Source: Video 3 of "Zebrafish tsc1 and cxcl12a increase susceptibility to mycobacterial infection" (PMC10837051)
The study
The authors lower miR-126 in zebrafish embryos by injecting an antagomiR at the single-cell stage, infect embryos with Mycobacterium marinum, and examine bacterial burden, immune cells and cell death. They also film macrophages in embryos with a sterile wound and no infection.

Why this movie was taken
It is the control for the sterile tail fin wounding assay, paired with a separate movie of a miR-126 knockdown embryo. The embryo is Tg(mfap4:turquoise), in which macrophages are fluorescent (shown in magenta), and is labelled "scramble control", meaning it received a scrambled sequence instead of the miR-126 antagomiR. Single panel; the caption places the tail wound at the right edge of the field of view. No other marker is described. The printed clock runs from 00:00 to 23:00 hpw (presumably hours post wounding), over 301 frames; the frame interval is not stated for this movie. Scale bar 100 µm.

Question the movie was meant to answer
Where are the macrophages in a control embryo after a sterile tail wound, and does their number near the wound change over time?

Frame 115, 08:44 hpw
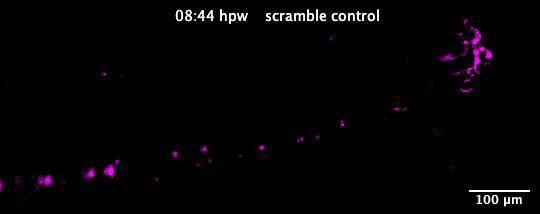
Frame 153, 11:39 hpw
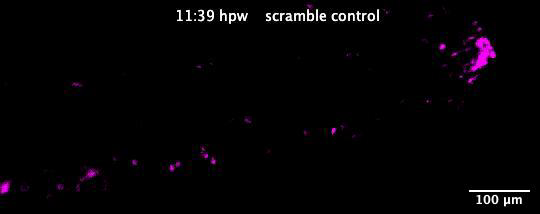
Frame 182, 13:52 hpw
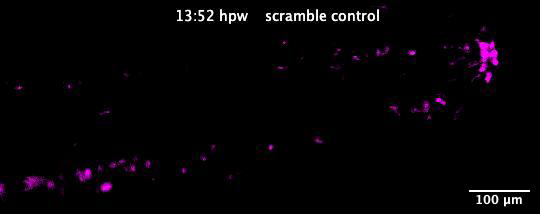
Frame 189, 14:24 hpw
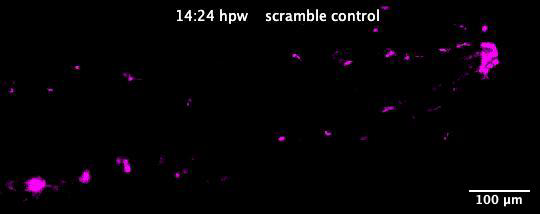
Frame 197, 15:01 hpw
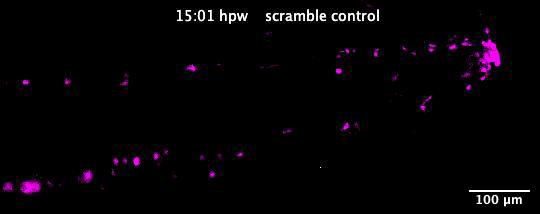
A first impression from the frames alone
One macrophage site in the trunk-side string stays occupied for about 16 hours while other cells stream past. Seen: from about 07:12 to 23:00 nearly every sampled frame has a bright, mostly rounded body at the same place along the tail, within roughly 5-10 µm. Neighbouring string cells move at 1.5-2 µm/min, and the wound cluster grows and shrinks. The notes record bodies holding place for hours, but not this duration. Inference: either one anchored macrophage ignores the wound, or a fixed niche is refilled by successive cells. Established: in zebrafish caudal haematopoietic tissue, some macrophages stay in contact with endothelium and blood stem cells, so a niche-resident subset not available for wound recruitment is plausible here.

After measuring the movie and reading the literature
A tail macrophage spot stays occupied 16 hours
In one wounded zebrafish embryo, one spot on the belly side of the tail held a macrophage for about 16 hours in two stretches (about 4 and 12 hours) split by a gap of roughly 15 minutes, and the movie cannot tell whether it was the same cell both times.

After a tail wound, macrophages leave the ventral string of the tail, probably the caudal haematopoietic tissue, and gather at the cut. The claim was that one place in that string stays occupied for about 16 hours while others pass.

For this one site in one embryo the occupancy is real. A bright body lies within 6.6 µm of the spot, 143 µm from the trunk-side edge, in 97.6% of 207 frames, against a median of 11% elsewhere; 12 combinations of threshold and window give 93-99%. The run of 15.9 h beats all density-keeping shuffles, the longest of which is 10.9 h. The body arrives mid-movie, shifts, deforms and vacates, so it is not a fixed artefact.

'One macrophage for 16 hours' is not shown. With one-frame gaps allowed, 12 of 12 settings split the stay into about 4 and 12 hours. At the break the occupant fades as another cell arrives from the tail side; a two-lobed body appears about 25 µm tailward, then one body walks back. A single cell would need a step of 30 µm, the largest in the series, and the later body is brighter and larger. A second cell was probably involved, replacing or joining the first. Identity cannot be proved at 4.6 min sampling with dim signal clipped.

Evidence against a special refilled post: in this movie reoccupation at other parked spots was about at chance once flank positions of the same site are removed (2 of 4 against 1.6; dorsal 0 of 3), and the site was not clearly favoured before parking. The knockdown wound movie gives 5 of 10 against 1.5, but with overlapping positions. Other spots also park, later, and the parked share rises 0.11 to 0.60, so general late settling may contribute. The knockdown wound movie shows stops of at most 5.9 h. An infected knockdown has a looser, drifting 16 h body. With single embryos nothing follows about genotype.

The cause of parking, the tissue and any indifference to the wound are untested: there is no vessel or stem cell label and no uncut embryo.

The paper plots macrophage area at the wound only (Fig 7G). Haematopoietic-tissue macrophages are known to be slower and later at tail wounds and to hold prolonged stem cell contacts. Long residence fits that; what is left is one site's dwell time and its single break.

Decisive test: photoconvert the occupant, image every 30 s with vessel and stem cell labels, include uncut embryos.

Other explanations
1. One anchored cell, 16 h: not shown. Two runs in 12 of 12 settings with one-frame gaps, an outlier step and changed size. For: the return is to the same spot. About 25%.
2. A fixed post that is refilled: tested and not supported at other sites. In V3 ventral 5 of 7 departures were followed by reoccupation against 3.1 expected, but 3 of the 5 hits are at x=81, the flank of this same site; without them 2 of 4 against about 1.6. V3 dorsal 0 of 3 (0.25 expected). V4 5 of 10 against 1.5, but its positions overlap and a returning cell counts as a refill. Before parking, the site was occupied 26% of frames 1-88 against a median 22% (80th percentile), so no clear early preference.
3. General late settling in this embryo (about 50% as contributor): ventral signal in dwells over 1 h rises 0.11, 0.31, 0.60 by thirds; other sites start about 5-11 h later. V4 gives 0.31, 0.16, 0.37.
4. Chance traffic (under 2%): 0 of 180 shuffles across windows and checks reached 15.9 h; maximum 10.9 h in 120 and 9.4 h in the repeats.
5. Dead or dying rounded cell (about 10%): for, rounded and still; against, shape changes and movement.
6. Pigment or fixed autofluorescence (under 3%): against, mid-movie arrival and vacancy.

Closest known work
Nearest: PMC6413720 (opened, passages). Photoconverted CHT and peripheral macrophages followed 24 h after tail amputation; CHT cells slower (106 vs 187 µm/h) and later (14.5 vs 9.7 h). Same tissue class, injury and duration. What is left as new: one spot's hours-long dwell and the break in it; averages only in the passages read.
PMC9524573 (opened, passages): prolonged macrophage contacts with blood stem cells in the CHT in 3 h movies; no wound, shorter.
PMC7604347 (opened, passages): tail transection lowers CHT macrophages at 24 h; counts the population, not the cells that stay.
PMC6422921 (opened, passages): review citing Li 2018 for VCAM+ macrophages retaining stem cells in the CHT. The original, PMC6492262, could not be opened.
PMC4596833 (not opened; abstract opening): the mfap4 line.

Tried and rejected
Regular somite-like spacing of parked sites (4 sites): p=0.21. Stage drift as cause of the break: a distal cell stays. Phase correlation is weak evidence because cells change: its ventral window gave a 10 px shift at frames 140-150, the break itself. Refilling as a rule at parked sites: not above chance in V3 once flank positions of the main site are removed. Early preference for the site: 80th percentile only. Duplicate frames: none.

